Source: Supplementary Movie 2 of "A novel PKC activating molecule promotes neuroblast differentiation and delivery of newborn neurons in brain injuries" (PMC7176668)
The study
The authors test EOF2, a plant-derived diterpene that activates protein kinase C (PKC), for effects on release of the growth factors neuregulin 1 (NRG1) and TGFα, on neural progenitors in culture, and on injured mouse brain.

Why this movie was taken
It is one of a set comparing treatments in serum-starved HEK293T cells transfected with a double-tagged growth factor. By the main text this one is mCherry-NRG1-GFP with EOF2 (5 µM); one figure legend instead cites movie 2 for the TGFα construct, so the construct is not fully certain. mCherry is on the N-terminal, ectodomain end and GFP on the C-terminal end, so loss of the ectodomain from the cell would lower mCherry/GFP. Each pixel shows that ratio in pseudocolour, red to blue (red high, blue low); black is background. Single panel, 40x objective, one image per minute, about 180 min of treatment; no clock or scale bar, and the frame of EOF2 addition is not marked.

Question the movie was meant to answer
Does the mCherry/GFP ratio in the cells change over time with EOF2, and if so how and where?

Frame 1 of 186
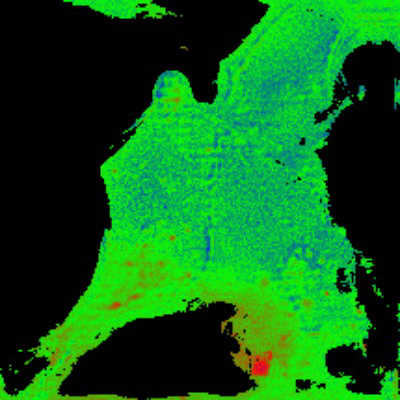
These are serum-starved HEK293T cells expressing a membrane-anchored growth factor precursor, probably pro-NRG1, tagged with mCherry on the ectodomain and GFP on the cytoplasmic tail. Such precursors normally travel through the ER and Golgi to the plasma membrane, where metalloproteases, mainly ADAM17 and ADAM10 in other work, cut near the membrane and free the ectodomain to activate ErbB receptors. PKC activation can promote that cut: in HEK293T cells carrying a similarly tagged NRG1, the phorbol ester PMA lowered mCherry/GFP within an hour while vehicle did not (PMC4929465). Serum starvation should keep basal stimulation low. The experiment asks whether EOF2 makes cells lose mCherry while retaining GFP, lowering the ratio.

At the start, the cells keep both tags: a broad, spread body has a low-to-intermediate mCherry/GFP ratio, so substantial ectodomain probably remains to be shed. The ratio rises toward both lower flanks and along a tapering process on the left, with small high-ratio puncta and one very high patch near the lower margin. The puncta are probably acidic endosomes: with the similar NRG1 probe, dots with mCherry alone disappeared when acidification was blocked (PMC4929465). Vesicles holding cleaved ectodomain would look alike. The ratio shows neither absolute amount nor surface location, and because EOF2 addition is unmarked, I treat this as a provisional baseline; one frame cannot show shedding.

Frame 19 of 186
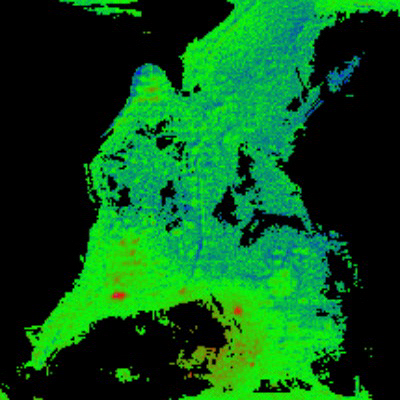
The cells still retain most of their tagged ectodomain, but the mCherry/GFP ratio already slips a little: on the display scale it ends about 5% lower over the body as a whole and more in the lower-right flank. A dip around frame 4 recovers only in part. This is what slow net shedding would look like at first, although bleaching of mCherry or a background shift would do the same, and the change is only about twice the minute-to-minute flicker.

Locally, the very high-ratio patch near the lower margin loses its intensity within several minutes, and the diffuse high ratio along the left flank and its process eases, while one punctum in that flank becomes more prominent. Vesicles moving, fusing or acidifying could redistribute the tags this way, as could local ectodomain loss.

Gaps appear all over the central body between the first two frames, and those on its right later join into a curved cleft. Cells could hardly draw apart in a minute, so these are probably dim areas, such as thin cytoplasm over a nucleus, falling below the display threshold. They are not evidence of shedding.

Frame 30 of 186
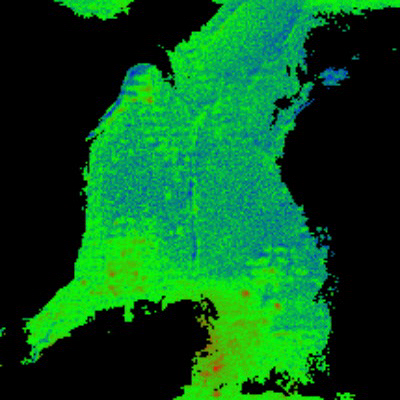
The cells still hold most of the tagged ectodomain: the mCherry/GFP ratio stays low to intermediate through the central body and higher in the lower flanks, and the slow slip seen earlier continues, slightest in the lower flanks and clearer in the centre and toward the upper end. It is too small to call shedding. If EOF2 is already acting, which seems likely given about 180 min of treatment in 186 frames, cleavage is only slightly outpacing the remaining or newly supplied precursor.

The main activity is in compartments of the left flank. Its strong punctum breaks up within about two minutes, another stands out higher up and then fades, and a streak returns low in the flank before giving way to small spots. This turnover fits moving endosomes or lysosomes, though vesicles leaving focus would look similar.

The internal gaps persist through frame 29 and are all filled at frame 30, with the outline of the cells smoothed at the same moment. A change that complete within one minute is the display threshold at work, not cytoplasm flowing back.

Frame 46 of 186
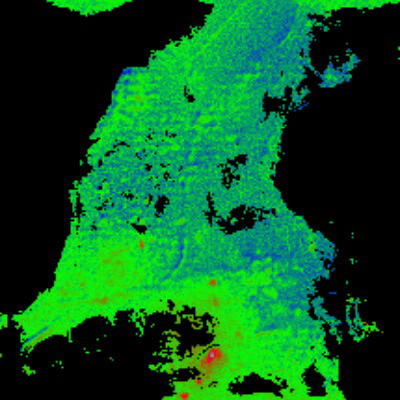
The cells still retain the ectodomain tag across most of the body: mCherry/GFP stays low to intermediate in the centre, with only a slow drift that has brought the whole body about 14% below its starting level on the display scale. The right flank drifts down more clearly. The most striking local change is opposite in direction: at the lower margin, small spots give way by about frame 33 to a high-ratio focus that persists and intensifies, while smaller puncta elsewhere come and go. This fits tagged material gathering in endosomes or lysosomes, where acid dims GFP or cleaved fragments part, though a change in focus could contribute.

The cells are also remodelling. The upper-left bulge flattens, its notch fills and the left flank spreads outward. Patches of signal in the concavity below flicker on and off, as they have since the start, so they may be thin lamella or only dim background near threshold.

The gaps are back within one minute, confirming a threshold effect. They lie either side of a narrow central line that bends over time, possibly a border between two cells, with gaps over nuclei that exclude the membrane protein.

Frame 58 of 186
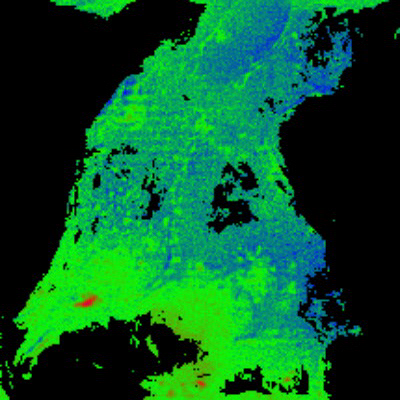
The cells now lose mCherry relative to GFP faster, and unevenly. The central body barely changes, but the ratio falls clearly in the lower-right flank from about frame 47, along the concavity margin beside it, and in the upper end toward the neighbouring cells. A low-ratio lobe also joins up from scattered patches at the upper right, probably a spreading lamella, and a low-ratio rim lengthens along the upper-left edge. Shedding from surface-rich membrane could produce this pattern; in other HEK293T cells PMA lowered the ratio of a similar NRG1 probe fastest in protrusions (PMC4929465). Thin, dim margins where background skews the ratio remain an alternative.

Vesicle-like compartments change separately. The lower-margin focus persists to frame 50 and is gone by 51, while a faint streak low in the left flank strengthens from about 48 into a bright body. Both coexist for several minutes, so one did not simply move to become the other. In the right flank, loosely scattered puncta draw into a recognisable cluster by 58, still high in ratio while its surroundings fall. Both probably mark gathering or acidification of tagged cargo.

The right-hand central gap enlarges irregularly, still consistent with dim signal near threshold.

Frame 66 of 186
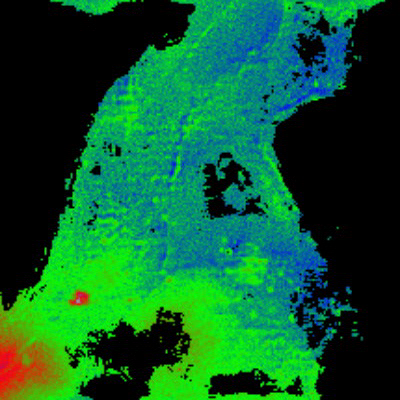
The cells keep losing mCherry relative to GFP: the right of the central body and the left flank both slip, and the body as a whole is now about a quarter below its starting level on the display scale. A one-minute dip at frame 59 affects every region and reverses at once, so it is not biology. The low-ratio rim on the upper-left edge shortens, weakening the hint of shedding there, and the upper- and lower-right lobes stay low but ragged, so thin lamella remains as plausible as local cleavage at those edges.

The abrupt change is at the tip of the left process, where a broad, very high-ratio zone appears between frames 65 and 66, grading smoothly outward over areas that had no signal. New synthesis or cleavage would hardly do this within a minute. More likely a rounded or dying cell, or cell debris, has drifted in above the focal plane, so I would not read it as these cells' response.

The left-flank body persists throughout and its highest-ratio core keeps growing, fitting clustered endosomes or lysosomes that go on gathering or acidifying cargo. The central gaps all vanish at frame 60 and return at 61, a threshold effect; by 66 the left one is mostly filled while the right one stays.

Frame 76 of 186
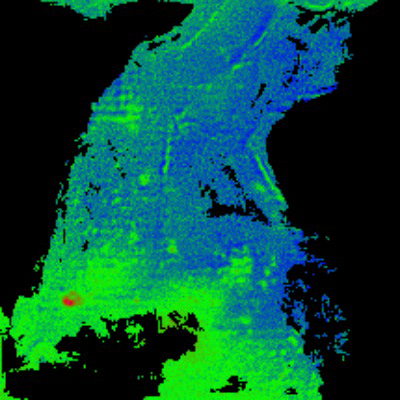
The cells continue the fall in mCherry/GFP that has been building, most visibly in the right of the central body, where the ratio slips further by about frame 70 and stays low to 75. Elsewhere these minutes bring little change. Net ectodomain shedding outpacing resupply would lower the ratio this slowly, and PKC-driven metalloprotease cleavage is a plausible cause. The large step between 75 and 76 is different: every region, including the lower flanks, drops together within a minute, so I read it as a background or focus shift and do not count it as shedding. The lower flanks keep a higher ratio, perhaps because they hold more intracellular precursor.

The left-flank body keeps its highest-ratio core through 75 while slowly shrinking and shifting outward, then is smaller at 76, so its cargo gathering has stopped or partly reversed. The right-flank cluster of puncta stays compact and high in ratio.

The very high zone leaves the left process by 67, when diffuse signal fills the concavity; a similar zone covers the lower-right flank at 68 and is gone by 69. This stepwise passage across the field strengthens the drifting-object reading. The right central gap shrinks as low-ratio signal fills it, still probably a threshold effect, while the right waist draws inward slightly.

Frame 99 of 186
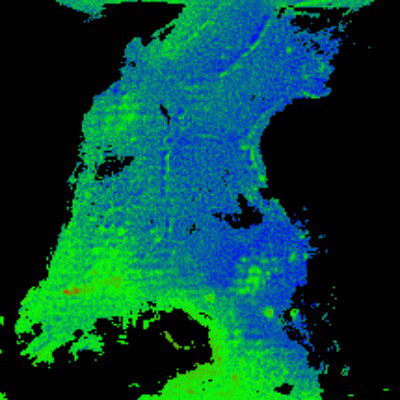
The cells keep losing mCherry relative to GFP. The abrupt drop at 76 largely reverses one minute later, confirming that it was not shedding, but beneath it the ratio falls steadily through 99 in the centre, the upper end, both right regions and the strip above the concavity. On the display scale the body is now about 45% below its start. The left flank declines too, though less, so the side-to-side difference is one of degree. A slow, lasting fall fits net ectodomain shedding better than one-minute jumps did, but mCherry bleaching, uneven thickness or background could still contribute.

The left-flank body opens into a streak by 77-80, keeps that form while weakening to 95, then partly recovers at 99. The streak lies along faint horizontal bands that stay fixed while the cells move, so its shape is not good evidence for a tubular compartment; I would say only that its high-ratio cargo has become weaker and more spread.

In the right flank, the cluster of high-ratio puncta persists while its surroundings fall, and a few rounded ones, probably vesicles, stand apart from it by 95-99. The right waist draws slightly further inward by 99.

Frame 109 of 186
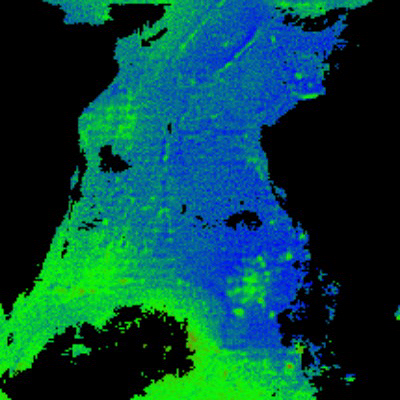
The cells carry the fall in mCherry/GFP further: the right of the central body and the lower-right flank slip again, the left flank a little, and on the display scale the body now stands at about half its starting level. One-minute swings, down at frame 104, up at 106 and down again at 107, occur in all regions together and say nothing about shedding. The right side stays lowest and the left and bottom flanks highest, but that order was already present at the first frame, so the gradient itself does not separate shedding from bleaching of mCherry or from uneven thickness.

Within the low-ratio flank, the established vesicle cluster loosens at its fringe into more distinct, wider-spaced high-ratio puncta by 105-109. These are probably acidic endosomes or lysosomes keeping the ectodomain tag, with GFP dimmed, while the surroundings fall. The left-flank body, compact at 101, fades from 102 and breaks into weaker spots, as if its cargo is dispersing.

The left process fills its ragged gaps and extends outward, becoming continuous by 109, probably as lamella spreads or thickens. The right waist stops drawing inward.

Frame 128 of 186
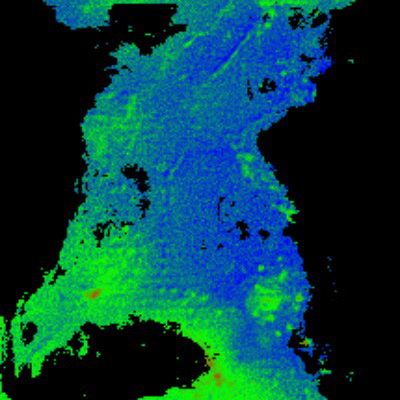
The cells slow their loss of mCherry relative to GFP. The right of the central body is nearly level, while the fall now works mainly through the lower-right flank and the bridge of cytoplasm above the concavity, where the ratio drops clearly by 128. The left process and left flank slip only slightly. The very low values at frames 122 and 125 occur in every region and recover within a minute, so they are fluctuation. Spread into lower areas that had kept a high ratio fits net ectodomain shedding outpacing resupply there, probably through PKC-driven metalloproteases, as the upper and central regions approach a floor; bleaching and changing thickness remain alternatives. The left process also frays.

Intracellular compartments behave differently. The right-flank vesicles, spread at their fringe at 109, cluster tightly by 119 and regain a higher core by 128 while the cluster shifts downward and outward with the flank. Endosomes or lysosomes gathering while their surroundings stay low would look like this. The left-flank body brightens by 119 and is compact again at 128, so its cargo was retained rather than lost. The margin at the concavity's right end stays very high, so loss remains uneven.

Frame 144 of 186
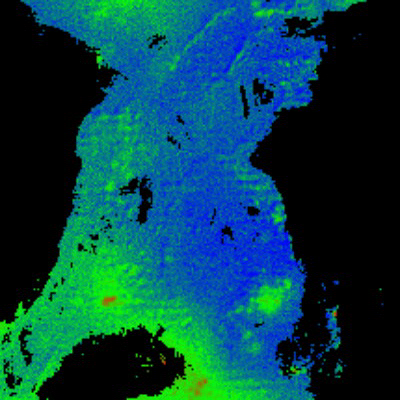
The cells hold the lower mCherry/GFP ratio across the centre and right without clearly extending it. The right of the central body is lowest around frames 136-139 and eases slightly by 144, while the left flank and concavity margin stay high. Net ectodomain loss, if that is the cause, may be nearing balance with new supply, or little cleavable precursor may remain there.

Vesicles in the right flank keep consolidating: the scattered puncta around the cluster, including a few very high ones near the margin at 136, become fewer, and by 144 the cluster is compact. Fusion or transport inward would fit, as would puncta leaving focus. The left-flank body stays compact and shifts slightly toward the cell interior, so its cargo is retained.

The cells also spread: signal closes most of the upper-left gap to the neighbour by about 130, and the ratio in that junction then rises a little, as thicker or less depleted cytoplasm moving in would do. The left process broadens, and the concavity's right end fills with its high-ratio edge moving along. The right waist sharpens, showing continued remodelling rather than general retraction.

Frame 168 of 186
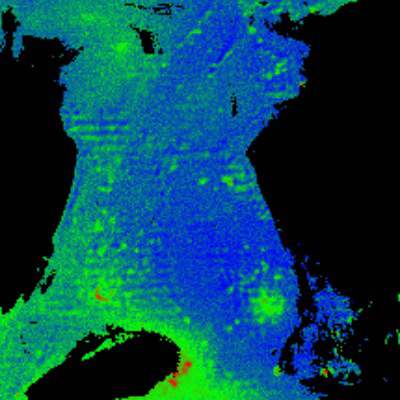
The cells keep the lower mCherry/GFP ratio through the centre and right, and the decline now eats into the left flank and the cytoplasm just above the concavity. The broad high-ratio haze around the left-flank body thins, especially after about frame 156, and the left process also slips lower. Loss of ectodomain from surrounding membrane, with tagged cargo retained in vesicles, would produce this contrast. It modestly favours continued shedding in these late-falling areas over the full balance I suggested at 144. The regular rows of spots in the flank follow bands fixed in the image, so most are probably not vesicles.

The left-flank body stretches into two lobes around 148-160, then draws together, fitting clustered endosomes that exchange cargo. The right-flank cluster stays compact, its core holding the same ratio while the surroundings are low, with new puncta around it and near the waist. The concavity margin remains very high, so loss is still uneven.

Patchy low-ratio signal expands beyond the lower-right flank, probably thin lamella, while the edge below the waist pulls inward. The internal gaps largely fill, consistent with a threshold effect.

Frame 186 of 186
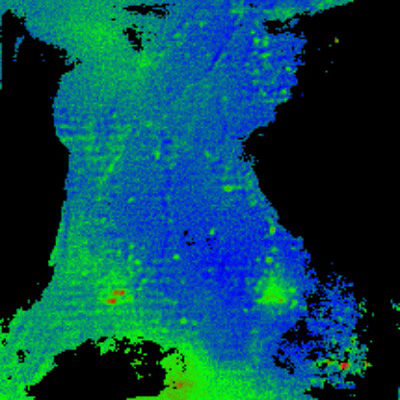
The cells end the movie with the lower mCherry/GFP ratio in place and no further fall. The left flank is level from 168 to 186, and the right of the central body even rises slightly, so the continued shedding I favoured on the left at 168 is not supported. This fits ectodomain loss that has run out of cleavable precursor or come into balance with new supply. A brief rise at 177 and drop at 178 affect the whole field and do not last.

Compartments in both flanks keep their high ratio. The right cluster stays compact with a persistent core, while the left body appears as two parallel streaks, a shape partly set by the fixed bands that cross this flank.

The concavity margin keeps very high spots past 178 and has lost its sharpest peaks by about 184, but stays high. Lower-right patches shrink near 177, then spread and join the flank by 186, probably dim lamella. The right waist draws in a little more.

Overall, the fall is substantial on the display scale, to a little under half of the starting value. It began early, ran gradually through most of the body to about frame 110-135, reached the left and lower areas last, and then levelled. It is compatible with EOF2-driven shedding, but without a marked addition or control this movie cannot establish the cause.

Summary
Transfected HEK293T cells send a growth factor precursor, probably pro-NRG1, to their surface. From other work, metalloproteases there can release its ectodomain, and PKC can promote that cut. Release would remove mCherry and leave GFP, while new precursor refills the pool.

At frame 1 the cells have a low-to-intermediate ratio centrally and a higher one in the lower flanks. The ratio then falls gradually almost from the start. On the uncalibrated display scale, the body is about 14% down by frame 46 (about 45 min), 30% by 75, half by 110 and 55% by 135, and it is level from there to 186. The lower-right flank falls most, the centre and upper end early, and the left flank and the cytoplasm above the concavity last, to about 165. Abrupt steps, such as those at 59, 76, 106, 122 and 178, affect all regions and reverse within a minute or two, so they are not biology. Vesicle-like compartments and the concavity margin stay high. Meanwhile the cells remodel, and the upper-left gap to the neighbour closes by about 130.

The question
The movie answers this partly. The ratio does fall, gradually and across most of the cells, and then levels. This fits net ectodomain shedding that exhausts its substrate or balances with resupply.

The cause stays open. EOF2 addition is unmarked, no control is shown here, and the construct is uncertain. Four companion movies also drift down, by about 18-45% on the same scale, against 56% here, but I cannot tell which had vehicle. In comparable published experiments vehicle left the ratio unchanged, while PMA lowered it within an hour for an NRG1 probe (PMC4929465); a related PKC-activating diterpene acted fast on TGFα and less on NRG1 (PMC8115324). The fall here is slower than the PMA case, which leaves room for mCherry bleaching. Bleaching alone should dim all structures alike, whereas the right-flank cluster ends near its ratio at frame 58, but that cluster may be acidifying. Background, focus and thickness could also contribute. The ratio cannot show ectodomain in the medium or identify PKC or a protease.

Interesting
First, high-ratio puncta in the right flank draw into a cluster by 58 and a compact one by 128-144, holding their ratio while the surroundings drop to about half. With a similar NRG1 probe, dots with mCherry alone vanished when acidification was blocked (PMC4929465), so acidic late endosomes are the likeliest identity. A perinuclear recycling compartment, which sustained PKC activation forms in HEK293 cells within an hour (PMC3823608), is another. I am fairly sure of the clustering, unsure of its identity. LAMP1 and Rab11 markers, a pH-insensitive tag and a PKC inhibitor would test this.

Second, the concavity margin stays high while adjacent cytoplasm falls. It might hold protected or newly delivered precursor, or trap shed ectodomain; thickness or background is equally possible. Confidence is low. Separate channels, surface antibody labelling and a metalloprotease inhibitor would help.

Third, the cell spreads at its upper left and meets its neighbour by about 130, while its right waist draws in, mostly before 76 and again after about 156. PKC-driven cytoskeletal change is plausible, but ordinary motility could suffice. I am confident of the remodelling, not its cause. A membrane dye in vehicle, EOF2 and EOF2-plus-PKC-inhibitor cultures would separate these.

